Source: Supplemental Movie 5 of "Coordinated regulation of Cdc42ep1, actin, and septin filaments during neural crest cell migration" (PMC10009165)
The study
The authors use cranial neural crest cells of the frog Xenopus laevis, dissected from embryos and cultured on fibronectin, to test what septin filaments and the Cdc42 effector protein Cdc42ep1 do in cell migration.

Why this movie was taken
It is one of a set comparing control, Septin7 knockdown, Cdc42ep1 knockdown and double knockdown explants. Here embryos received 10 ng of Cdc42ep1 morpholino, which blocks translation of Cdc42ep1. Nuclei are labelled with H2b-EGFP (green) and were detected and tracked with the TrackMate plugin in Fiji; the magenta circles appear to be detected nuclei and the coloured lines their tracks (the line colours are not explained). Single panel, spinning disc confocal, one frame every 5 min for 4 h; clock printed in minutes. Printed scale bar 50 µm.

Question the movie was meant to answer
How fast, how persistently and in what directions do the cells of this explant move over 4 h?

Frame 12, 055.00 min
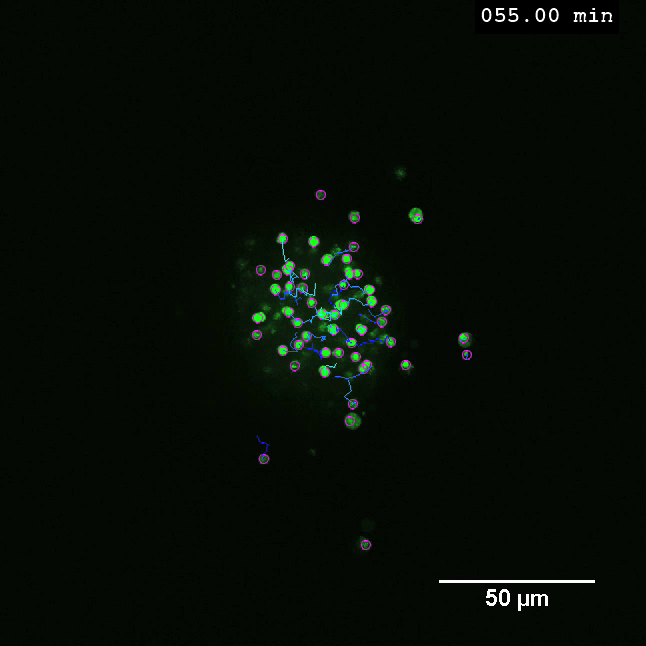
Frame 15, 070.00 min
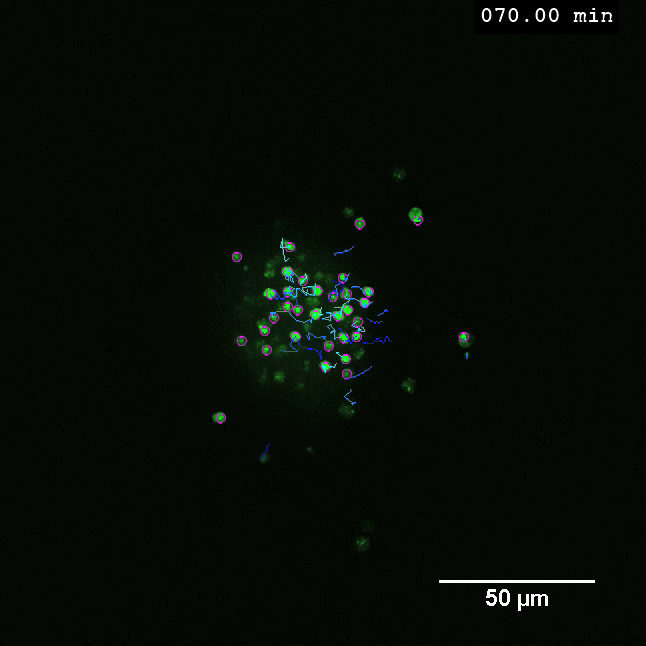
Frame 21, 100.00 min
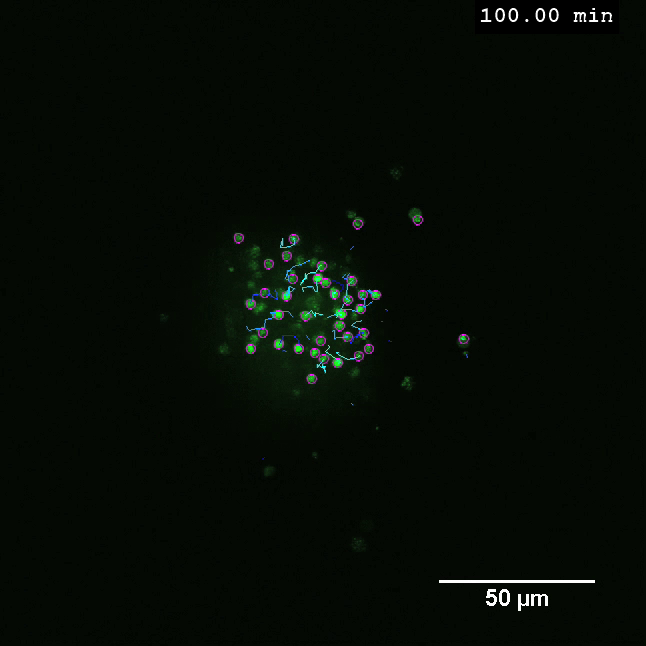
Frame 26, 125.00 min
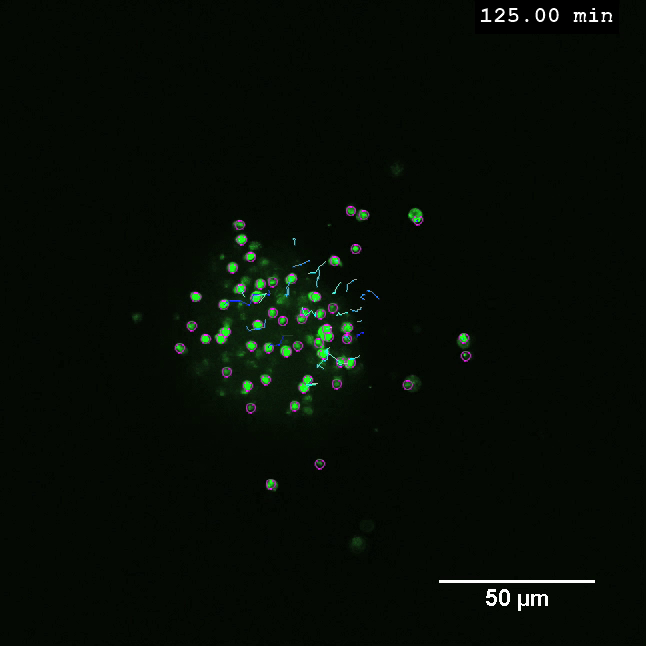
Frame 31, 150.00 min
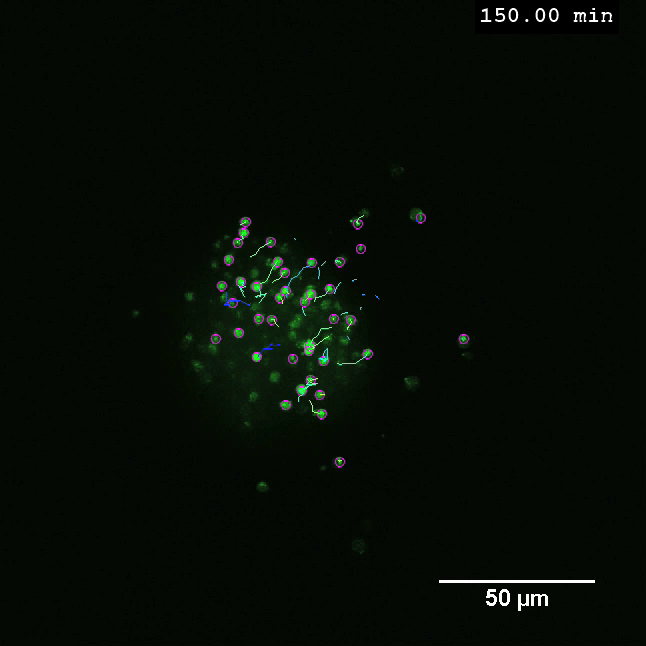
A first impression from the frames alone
The same flank pulls in within one sampling step three times, with slow re-spreading between. Seen: between 55 and 60 min, around 115 min, and between 215 and 220 min, rim nuclei leave their positions, track ends remain on bare substrate, and the blurred tissue edge lies about 5-8 µm farther in by the printed bar. Most separate cells keep their places. After the optical sharpening at 125 min, the outermost abandoned track ends are still empty, so the 115 min step was not only a focus loss. Established: neural crest clusters pull inward on their edge adhesions, so failing adhesions would let the rim recoil. Inference: this flank goes through load-and-fail cycles (slow spreading, adhesion failure, recoil), or an edge actomyosin contraction fires. The intervals of about 55 and 105 min may be chance. A rim loss also occurs in the control movie of the set, so the knockdown need not cause it.

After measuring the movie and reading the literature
Frog cell cluster's rear edge snaps inward repeatedly
Three times in four hours, one side of one creeping cluster of frog neural crest cells jumped inward within five minutes and then slowly spread out again; the one untreated cluster examined also lost parts of its rim in single steps, so the gene knockdown need not be the cause.

Not testable here: why the edge lets go. Only nuclei are labelled, every 5 minutes, in one plane. A test of whether the front speeds up at each release was inconclusive (p=0.06, three events).

What is seen is firm. A cluster of frog neural crest cells on fibronectin should spread and creep smoothly, but one side of this explant does not. An outline segmentation over all 48 steps, with no frame marked, returned the first reader's three steps as its three largest inward movements: 12 to 13, 23 to 24 and 44 to 45. The right edge jumped 20-24 pixels (6-8 micrometres by the printed bar) against a usual step of +0.7 with a spread of 2.2, then crept out by about one pixel per step. At those steps 18 of 39 right-rim nucleus positions lost over three quarters of their signal, against 0 of 34 at quiet steps and 0 of 16 on the opposite rim. The other 21 kept more, through overlap, haze or staying in place.

The microscope did not move: bright lone cells stayed within about a pixel and, at the first and third jumps, in focus. The second jump fell in a drifting, blurred stretch, but after refocusing 6 of 10 positions were still empty.

One part of the description needs correcting. The edge record does not show this flank leading early spreading, and the tissue centre moved 57 pixels away from it. It is mainly the trailing side. This is not exclusive: the upper margin dropped with it twice, and lower edges showed seven smaller losses.

The control explant moves right. At 18 to 19 its left rim emptied at 14 of 19 positions, and at 24 to 25 its upper rim at 11 of 21, against 0 of 33 at quiet steps; its leading rim lost 7 of 29 at the first of these and 0 of 15 at the second (also). So the knockdown is not needed. Septin7 and double-knockdown movies were not clean enough to count.

The best account, about 65%, is part of a tense, mainly trailing rim losing its attachment. Active contraction of that rim would look the same. Ablating adhesions in neural crest protrusions does cause recoil, and cell aggregates on micropatterns cycle through protrusion, detachment and rearward flow, so the kind of event is known.

The source paper's parts that show this experiment do not report it. Rim tracks end at the jumps, so its speeds and rose plots probably under-count them; that is inference.

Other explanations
1. Active contraction of a rim or rear actomyosin cable pulls the rim in (about 22%; may also trigger detachment). For: rear contraction of neural crest clusters is stated in PMC12822358. No direct evidence here for or against.
2. Stage shift, tilt or focus jump (about 3%). Against: lone cells stay put and, at events 1 and 3, in focus; opposite rim 0/16 emptied; rim positions still empty after refocus (6/10). For: general defocus was present before event 2.
3. Nuclei at unchanged lateral position but in another plane (the first reader's refuting case; about 3% as the whole explanation). Against: 18/39 positions lose over 75% of summed signal, and the outline itself moves 20-24 px. Some contribution is likely, since 21/39 kept more than 25%.
4. Mechanical or medium disturbance peeling a weak rim (about 5%). A refocus is visible between 120 and 125 min, after and not at the 115 min jump; scattered cells stay. Not excluded.
5. Photodamage or dying rim cells (about 2%). Against: the rim re-spreads after each jump.
6. Knockdown-specific defect: not supported, since the one control explant does it too. One explant per treatment cannot compare frequency.

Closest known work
Nearest opened: PMC11285874 (passages). Aggregates on adhesive micropatterns cyclically protrude, retract, detach and move up and rearward. Same: repeated edge detachment, out-of-plane rounding, re-spreading. Differs: other cells, set by the pattern boundary, individual cells around the rim. Left as new: abrupt multi-cell rim jumps, repeated on one flank, in freely spreading neural crest explants.
PMC5988567 (passages): Xenopus neural crest; ablating adhesions in protrusions gives recoil. Differs: imposed, single-cell scale.
PMC12822358 (passages): states rear contraction and supracellular cables in neural crest clusters. Differs: chemotaxis; no abrupt rear jumps in the passages found.
PMC6304987 (cited in PMC11285874; tried, not in the open collection): spontaneous migration of aggregates; probably closer still, unread, so novelty is held down.
PMC10881163 (abstract only): irregular abrupt trailing-edge retraction in single fibroblasts.

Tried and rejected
Ray-based edge on raw haze: corrupted by lone cells and noise; replaced by largest-component segmentation. Patch cross-correlation locked on to overlays and lone cells; point matching gave 25-47% at the jumps, and one best shift sat at the search limit, so no internal displacement field is claimed. Median nearest-neighbour step (0 px in the main movie) is contaminated by noise peaks; not used. Front acceleration p=0.06, inconclusive. Left and right edge steps anticorrelate even without events (r=-0.52), as any drift about a fixed centre would give. Edge steps flagged in Video4 and Video6 mix with focus and brightness; not counted. Periodicity untestable with 3 events. Opposite-rim control in a check is thin at event 1 (n=1), and one quiet step had n=1.

